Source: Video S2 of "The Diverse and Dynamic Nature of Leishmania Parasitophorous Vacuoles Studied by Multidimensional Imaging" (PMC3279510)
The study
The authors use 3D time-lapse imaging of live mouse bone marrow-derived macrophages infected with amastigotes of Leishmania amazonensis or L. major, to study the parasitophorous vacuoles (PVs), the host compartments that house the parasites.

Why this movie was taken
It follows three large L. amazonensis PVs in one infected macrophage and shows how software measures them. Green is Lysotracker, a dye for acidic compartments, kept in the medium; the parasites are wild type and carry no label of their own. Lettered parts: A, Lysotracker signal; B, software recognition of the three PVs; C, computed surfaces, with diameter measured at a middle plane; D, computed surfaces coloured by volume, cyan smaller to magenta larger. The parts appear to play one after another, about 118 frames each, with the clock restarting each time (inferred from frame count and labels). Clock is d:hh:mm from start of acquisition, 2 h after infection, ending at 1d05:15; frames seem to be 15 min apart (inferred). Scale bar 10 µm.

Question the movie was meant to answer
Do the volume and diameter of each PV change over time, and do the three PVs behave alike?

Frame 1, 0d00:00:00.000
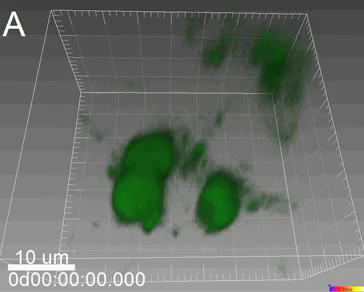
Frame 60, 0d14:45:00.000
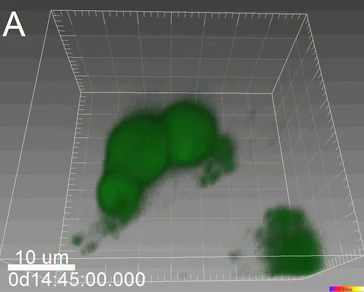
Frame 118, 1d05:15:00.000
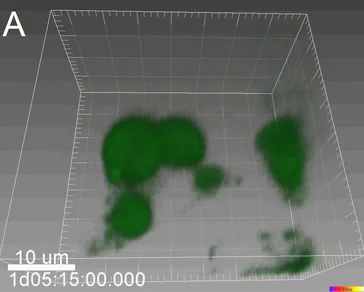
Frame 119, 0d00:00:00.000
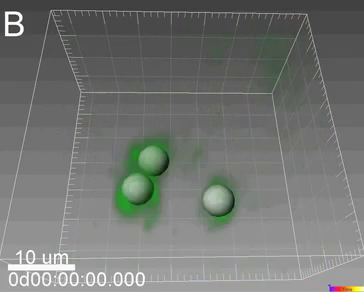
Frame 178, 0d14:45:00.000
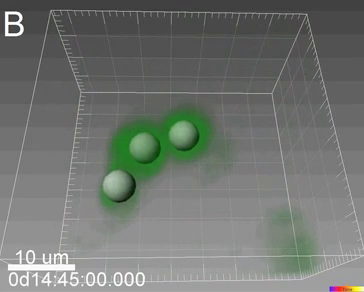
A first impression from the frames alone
About 28 h of contact ends in probable separation instead of coalescence. Seen: the two PVs press together from the first frame, keep a waist as they pivot and change relative size, and stand apart as round bodies by frame 118; the computed surfaces agree (frame 472). Known: L. amazonensis PVs are regarded as fusogenic, so prolonged contact followed by parting is not the simple expectation. Inference: fusion may be limited after docking, or a once-connected PV may undergo fission. The thresholded section still shows a neck at the end (frame 354), so complete separation is probable but not proven.

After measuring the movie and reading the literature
Two touching parasite vacuoles part without merging
In one infected macrophage, two Leishmania amazonensis vacuoles stayed side by side, apparently touching, for about 28 hours and then drew apart as two round bodies instead of merging.

What cannot be tested comes first: the dye fills the vacuoles, so no frame shows whether two membranes met, or whether a pore ever joined them. What can be seen is that one pair, in one macrophage, stays side by side for about 28 hours and then draws apart.

For the first five hours the two overlap heavily in the view (centre distance 0.72 of summed radii); from then on they lie as touching spheres would, at 0.95-0.98 in frames 21-80. In the last hour or so they separate, haltingly. The raw image opens in 3 of the last 14 frames, and these are the same three times at which the authors' surfaces come apart. Between the first and second opening the pair closes again. The thresholded section keeps a thin bridge, in a gap that also holds small acidic vesicles.

I favour two separate vacuoles throughout, at about 75%. The smaller was brighter in 95 of 95 clean frames, and depth is a weak excuse, because the third vacuole kept its brightness as it moved from front to back. Real fusion, in Video S4, erases the boundary in one 15-minute step.

Several results point the other way. The brightness of the two converges to a ratio of 1.05, although the third vacuole dims in the same way. Vacuoles about to fuse in S4 were already equally bright, so brightness can only argue for separateness, never for joining. The paper's own volume curves show opposite jumps in this pair near 4 h and again at 15-19.5 h. Swapped labels or a shifting seam would explain them, but exchange of contents is not excluded. Fission of a necked vacuole keeps about 15%.

A second pair, in one of three other movies opened, behaves alike: together in S4 for about six hours, then clearly apart, then close again. So apparent contact followed by parting was counted twice, in two cells. I claim nothing wider.

The source paper plots this cell only to about 21 h and does not mention the parting in the passages read. It does say early fusion is seldom seen. The nearest earlier paper, PMC2998430, describes L. major vacuoles that adhere to L. amazonensis vacuoles without fusing, and phagosomes that wait for hours. What remains new is the ending: contact between two large L. amazonensis vacuoles that is given up. It is a modest addition, as fusion is rare and vacuoles move. Imaging a limiting-membrane marker and a content tracer at short intervals would settle it.

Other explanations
1. Fission of a vacuole that was joined by a neck, or joined and parted more than once (about 0.15). For: wide section neck until about 27 h; converging brightness; reciprocal b-c volume spikes in Fig 1D. Against: blur gives the same neck to the third PV, which was plainly separate at frame 1; the brightness difference persists for a day; convergence also occurs with the third PV.
2. Overlap in depth without membrane contact for much of the time (about 0.07 as main account, more likely as part of the first 5 h, ratio 0.72). Against: from 5 h both lie in the same middle plane in part C at a ratio near 1.
3. Small transient pore or lipid transfer from the smaller to the middle PV (about 0.03). For: opposite size trends and reciprocal spikes. Against: the third PV also grew without it before contact; no tracer.
4. Pure segmentation artefact: rejected for the parting, because the raw rendering opens at the same three frames as the surfaces; accepted for the seam between coloured surfaces, which the software makes by splitting touching objects.

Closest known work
Nearest: PMC2998430 (passages opened). L. major amastigote PVs adhere to L. amazonensis PVs without fusing for up to 11 days; it also cites phagosomes in contact for hours before fusing, and L. amazonensis PVs in contact at 2 h with fusion only by 12 h. Same: prolonged contact without fusion. Different: parting of two spacious L. amazonensis PVs after contact is not described in the passages read; that is what is left as new.
PMC3279510 (opened): same cell; reports size divergence, rare early fusion and later fusion, not the parting.
PMC6594656 (passages opened): L. amazonensis PV fission in ATP6V0d2-silenced macrophages, small tight PVs. Different: silenced cells, with parasite division.
PMC4900624, PMC2562527 (passages opened): PV enlargement by CD36 and LYST; no parting found.
Veras 1996 and Real 2008 known only as cited there.

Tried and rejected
Colour seam in part D as proof of a septum (software splits touching objects). Neck width in part C to decide one lumen or two (a plainly separate PV acquires the same neck). Brightness convergence as mixing (third PV dims likewise). My first statement that sizes changed with 'no volume step' is withdrawn: Fig 1D has reciprocal steps and spikes. Automatic tracking at 19-25 h: positions held in many frames, excluded. Threshold blobs in S4: too coarse during contact, replaced by line profiles with hand-placed centres. Searches for vacuole contact without fusion gave no paper on reversible contact between these PVs; only open papers are reachable.

